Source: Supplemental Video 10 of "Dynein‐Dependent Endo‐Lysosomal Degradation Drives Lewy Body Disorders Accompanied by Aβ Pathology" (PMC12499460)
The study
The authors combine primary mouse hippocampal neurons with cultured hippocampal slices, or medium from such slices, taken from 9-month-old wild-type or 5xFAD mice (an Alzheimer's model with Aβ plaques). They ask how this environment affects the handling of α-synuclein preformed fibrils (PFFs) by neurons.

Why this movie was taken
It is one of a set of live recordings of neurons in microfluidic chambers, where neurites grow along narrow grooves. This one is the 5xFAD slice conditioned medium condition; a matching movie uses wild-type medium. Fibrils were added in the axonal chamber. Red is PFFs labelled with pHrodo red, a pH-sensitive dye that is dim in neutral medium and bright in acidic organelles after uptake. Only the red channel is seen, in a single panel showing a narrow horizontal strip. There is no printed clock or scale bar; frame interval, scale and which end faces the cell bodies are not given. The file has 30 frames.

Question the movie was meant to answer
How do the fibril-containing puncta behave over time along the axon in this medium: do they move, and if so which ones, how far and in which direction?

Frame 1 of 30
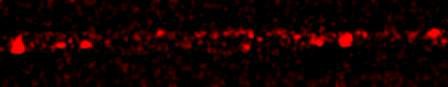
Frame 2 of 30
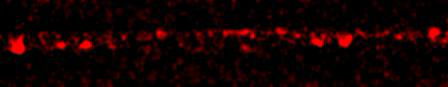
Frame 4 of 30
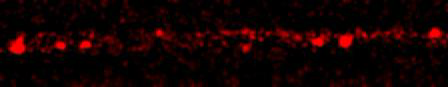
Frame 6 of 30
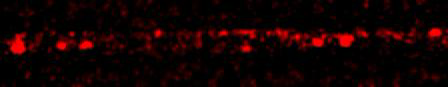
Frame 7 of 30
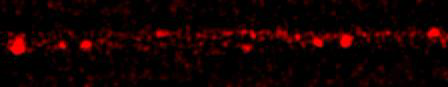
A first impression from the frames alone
Fibril organelles of very different load stay parked at fixed sites for the whole recording. Seen: every resolvable punctum, bright or dim, holds its site from frame 1 to 30 with only a slight wobble. Known: axonal late endosomes and lysosomes normally form a mixed population, some moving toward the cell body and many stationary. Inference: because small, weak organelles are as immobile as large ones, poor fit of swollen lysosomes in a thin axon cannot be the whole explanation. Tethering, loss of motor engagement or balanced motors affecting all fibril cargo would fit. If the frame interval is long enough, this is the main answer of the movie. One strip cannot assign the stalling to 5xFAD medium, since α-synuclein fibrils alone may slow transport.

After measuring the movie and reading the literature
Fibril-loaded organelles stay parked in one axon strip
In one axon strip bathed in medium from Alzheimer-model brain slices, all eight named fibril-carrying organelles stayed put whether bright or dim, but 23 of 26 in the matching healthy-medium strip did too, and the paper already reports stalled transport.

Neurons swallow α-synuclein fibrils at their axon tips and should carry them, inside acidic organelles, back to the cell body for breakdown. The first reader saw that in medium from 5xFAD slices every resolvable fibril organelle, bright or dim, stayed where it was.

First, the limits. There is one axon strip per condition, no stated frame interval, no fibril-free axon and no Aβ-depleted medium. Neither the medium nor any mechanism can be tested here, and the comparison with wild type is not significant: 2 of 20 fibril spots shift more than 3 px in 5xFAD, both doubtful, against 3 of 26 in wild type (Fisher p = 1.0, or 0.25 without the doubtful two).

The observation itself is correct. All eight named puncta end within 2 px of their start, less than their own width. A search for moving spots found none above shuffled frames (p = 0.88), while the same search recovered 70 of 72 artificial movers of amplitude 80-120 and was positive in both wild-type movies (p = 0.01). Fainter movers would often be missed. Stillness is not perfect: half of the 20 detected spots creep measurably, mostly 1-2 px rightwards and partly as shared drift, and the isolated upper-edge one is matched by LysoTracker.

What does it mean? Parking is mainly the baseline, since 23 of 26 wild-type fibril spots are parked too. The exceptions are small and dim: one punctum, seen in red and green, steps about 9 px, and two others drift. A lost moving minority in 5xFAD medium is possible, not shown. In the 5xFAD strip 0 of 18 LysoTracker spots moved more than 3 px, which would suit a general arrest of acidic cargo, but most lie at the fibril sites. That dim spots are fixed does weaken simple jamming as the only cause, yet brightness is a rough guide to size and the largest spots are saturated. Tethering, motor loss and balanced motors cannot be separated.

The source paper already states that axonal trafficking of lysosomes and α-synuclein was impaired in AD conditions while smaller puncta moved in wild type. Its Fig S9 legend describes this experiment with manual tracks and enlarged puncta; the picture could not be opened. Elsewhere, mostly stationary fibril puncta with a few travelling dots are reported, and fibrils or Aβ reduce moving cargo. What is left is a parked count for one strip: real, but ordinary.

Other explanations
1. Aβ-related dynein disengagement as the main cause of parking here. For: the paper's dynein data and Aβ-oligomer/dynein work. Against: 23 of 26 WT spots also parked; motors not tested in any movie. 0.1.
2. Fibrils themselves slow transport in both strips. For: fibrils or ribbons cut the moving endosome fraction by 49% or 45% without AD medium. Against: no fibril-free axon here. As a contributor 0.4.
3. Recording too short or too sparse. For: no clock or interval found. Against: the same 30-frame format shows a WT step and drifts, if intervals are equal. 0.25.
4. Jamming of swollen organelles as the only cause. Against: dim, small-looking spots (x160, x246) are fixed too. For: the authors mark enlarged puncta in 5xFAD medium; brightness is not size. 0.1.
5. Fibrils outside cells or on the groove. For: no membrane marker. Against: pHrodo needs acid, and red and green mean images correlate at 0.83, though both follow the same neurite. 0.1.
6. Unhealthy axon. No viability test; x160 creep argues mildly against. 0.1.
Rivals 2-6 can overlap.

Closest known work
Nearest: PMC12499460 (source; opened): same movie, states impaired transport in AD and moving small puncta in WT. Left over: only a parked count for one strip and the remark that dim puncta are parked too.
PMC12009960 (opened): fibril puncta in human neurites in microfluidic devices; most stationary, some small dots travel, about 1.1 µm/s retrograde in channels; swelling suggested as cause. Same: mostly parked. Differs: no AD medium, ATTO dye.
PMC9118757 (opened): α-synuclein fibrils or ribbons cut the moving endosome fraction by 49% or 45%, Aβ fibrils or oligomers by 56% or 29%. Differs: purified Aβ, cortical neurons, nanodiamond cargo.
PMC5235353 (opened): most amphisomes stationary in hAPP axons; Aβ oligomers disrupt dynein-Snapin. Differs: no fibrils, neuron's own Aβ.
PMC4789229 (opened, no matching passage; abstract only): axonal transport of α-synuclein fibrils in microfluidic devices.

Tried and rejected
Hidden runs in S10: velocity stacking with 100 shuffles and injected spots found none; the earlier 3-shuffle run was too few to judge. Creep of 1-2 px not called transport, because part is shared drift. Shifts at x238 and x398 judged to be fading neighbours, not proved. A medium effect from counts: not significant. S9 and S12 as replicates: merges. Ranking load among large spots: saturated.

